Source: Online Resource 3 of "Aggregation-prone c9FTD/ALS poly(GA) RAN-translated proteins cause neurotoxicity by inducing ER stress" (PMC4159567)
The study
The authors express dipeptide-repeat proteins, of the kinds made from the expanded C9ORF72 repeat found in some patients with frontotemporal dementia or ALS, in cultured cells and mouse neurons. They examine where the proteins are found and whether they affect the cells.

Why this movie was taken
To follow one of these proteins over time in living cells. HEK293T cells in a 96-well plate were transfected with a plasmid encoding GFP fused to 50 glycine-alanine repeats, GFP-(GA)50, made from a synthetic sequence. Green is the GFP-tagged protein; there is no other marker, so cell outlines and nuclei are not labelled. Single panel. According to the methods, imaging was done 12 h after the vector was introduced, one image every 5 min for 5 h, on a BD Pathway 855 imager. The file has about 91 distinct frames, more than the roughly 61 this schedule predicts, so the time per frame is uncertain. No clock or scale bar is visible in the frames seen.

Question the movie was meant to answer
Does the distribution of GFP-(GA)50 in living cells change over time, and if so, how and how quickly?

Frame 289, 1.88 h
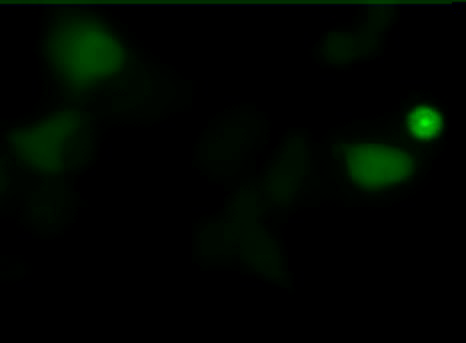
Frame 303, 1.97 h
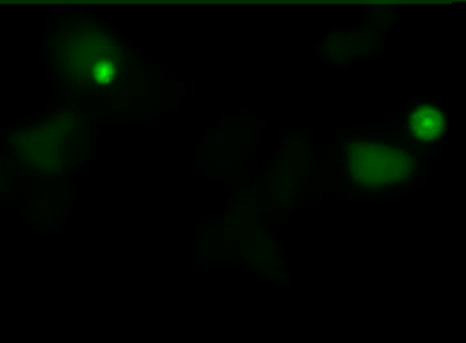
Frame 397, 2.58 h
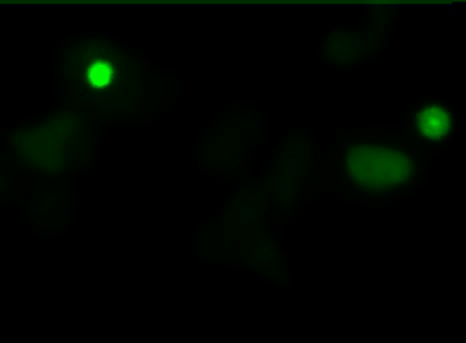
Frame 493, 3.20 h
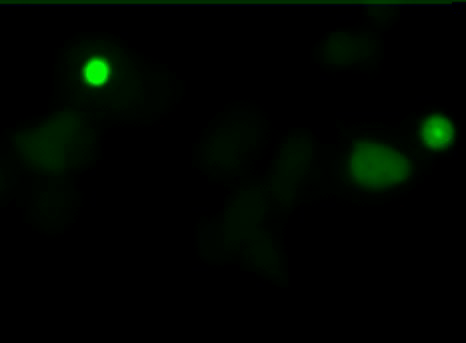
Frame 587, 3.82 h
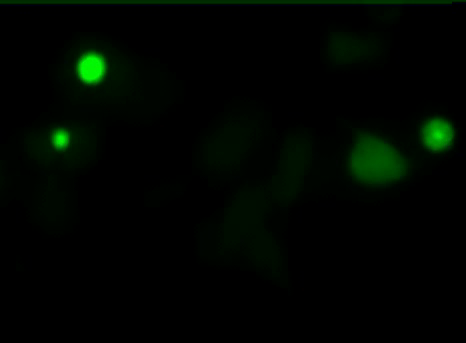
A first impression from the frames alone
All-or-none conversion: a long smooth phase, then one compact inclusion within a single recorded interval, at different times in three cells. Frames: each cell is smooth in one recorded image and holds one intense body in the next (about 1.97, 3.6 and 4.53 h), with a third to a half of its dispersed signal lost at once. Knowledge: nucleation-limited amyloid-like assembly has a lag followed by rapid capture. Inference: each cell probably crosses a rare nucleation barrier and growth is then fast, so a snapshot of mixed diffuse and inclusion-bearing cells would be one process caught at different times, not two stable cell types.

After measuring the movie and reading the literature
Repeat protein suddenly clumps, cell by cell
In three of three cells followed, a smoothly spread disease-linked repeat protein gathered into one bright clump between one picture and the next, at three different times, a conversion the source paper already reports.

What cannot be shown here comes first. This 5-min wide-field series has no live control, calibration, photobleaching or faster imaging, so a nucleation barrier is inferred. The events themselves are already in the source paper.

In 3 of 3 cells, GFP-(GA)50 is smooth in one source image and forms one bright body in the next. Before each event the strongest spot stays within the cell's texture; it then jumps 7- to 27-fold, while dispersed signal away from the body drops 12-14 null standard deviations. A body drifting into focus would not drain the same cell.

Three points narrow the first reader's account. The file contains 49 source images, so at 5 min each it spans about 4 h and events fall near 95, 175 and 220 min. The display appears scaled to each image's maximum: when the upper cell converts, all other regions dim by 19-31% together. Corrected first-interval losses are 26%, 26% and 53%, so 'a third to a half' holds in 1 of 3. Completion in one interval also holds in about 1 of 3: the upper cell loses a further 43% of the remainder in the next interval, the angular cell declines for 25 min.

Is the delay chance or concentration? The evidence is mixed. The angular cell is dimmer than the elongated cell in 35 of 35 images, by brightness and total, yet converts about 45 min earlier. But the upper cell, first to convert, has the largest total signal and rises from 0.63 to 0.80 of the elongated cell's brightness beforehand; the elongated cell also brightens before its turn; and none of about eight dim cells converts. Threshold, chance, and gathering of unseen small aggregates all remain possible. One process caught at different times is seen for three cells; it is not shown for the dim cells.

The paper states conversion within 5 min and enlargement over about 30 min, shows one cell in Fig. 2b, and suggests a critical threshold followed by seeding. Online Resources 2 and 4 show fixed cells only. The nearest outside result is huntingtin exon1 in HEK293 cells, with rapid capture of the cell's signal. Soluble and inclusion-bearing poly-GA cells have been sorted at matched expression. What remains is a small quantitative supplement: a corrected clock, a display artefact, per-cell losses and one suggestive pair of cells.

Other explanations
1. Concentration threshold, local or cell-specific, then seeding (the authors' suggestion), about 35%, overlapping the best explanation. For: rising brightness before 2 of 3 events, largest-total cell first, 0 of about 8 dim cells. Against: 1 pair of 3 cells in the wrong order (angular before elongated). Wide-field brightness is not concentration, so not excluded.
2. Gathering of invisible small aggregates into one body (aggresome-like), about 15%. For: one compact body; 5-min gap. Against: no visible foci in 3 of 3; blur and compression limit this.
3. Liquid condensation then hardening, about 10%. Round bodies fit; no fusion or FRAP.
4. A body moving into focus or from a neighbour, under 3%. Against: concurrent dispersed loss in 3 of 3.
5. Display or encoding artefact as cause of the events, under 2%; rescaling is present and exaggerates one of three losses.
6. Rounding or death, under 5%. Against: smooth remnant remains around or beside the body in 3 of 3; no death marker.

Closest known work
PMC4159567 (source; passages, figures and supplements opened): the same movie and conversion, with threshold and seeding suggested. Left over: measurements in three cells rather than one shown.
PMC5971205 (passages opened), nearest outside paper: HEK293 time-lapse of huntingtin exon1-GFP, 'rapid growth of an intensely fluorescent aggregate that sequestered the entire fluorescence signal in the cell', sometimes through a visible dim intermediate (61% for 43Q, 35% for 97Q). Different protein; here no dim intermediate was seen in 3 of 3 and dispersed signal remains.
PMC7455042 (passages opened): sorted live polyGA101 cells, 35% with inclusions; soluble and inclusion-bearing cells could be matched for median expression. This already indicates overlap in expression between the two states for poly-GA, by snapshot, not by following cells.
PMC10624427 (passages opened): nucleation-limited polyQ amyloid in yeast, two populations at the same concentration.
PMC11761134 (passages opened): GA20 did not appreciably assemble in yeast; length differs.
PMC4159571, PMC5886201, PMC8842533 (passages opened): poly-GA inclusions, no live single-cell kinetics in the passages.
PMC9814621 (passages opened): photoreleased GA oligomers over hours.
PMC8368079 (abstract opening only): threshold-triggered huntingtin inclusion growth in yeast.

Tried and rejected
Earlier statement that the elongated cell being brightest favours chance over threshold: narrowed after tracking ratios, because upper-cell relative brightness rose before conversion and its total signal was largest. Raw dispersed loss in the upper cell: rejected, all cells dim in that image. Total-signal conservation: not used; bodies clip and the display response is unknown (corrected totals 1.08, 1.29, 0.90 at the event; the elongated crop cut through the body). Upper-body area jump when the angular cell converted: caused by overlapping boxes. Nuclear remnant in the elongated cell: seen as a rounded remnant, no nuclear marker, not claimed. Automatic count of dim cells: merged outlines, so a count by eye is given. Visible precursor foci: none found.

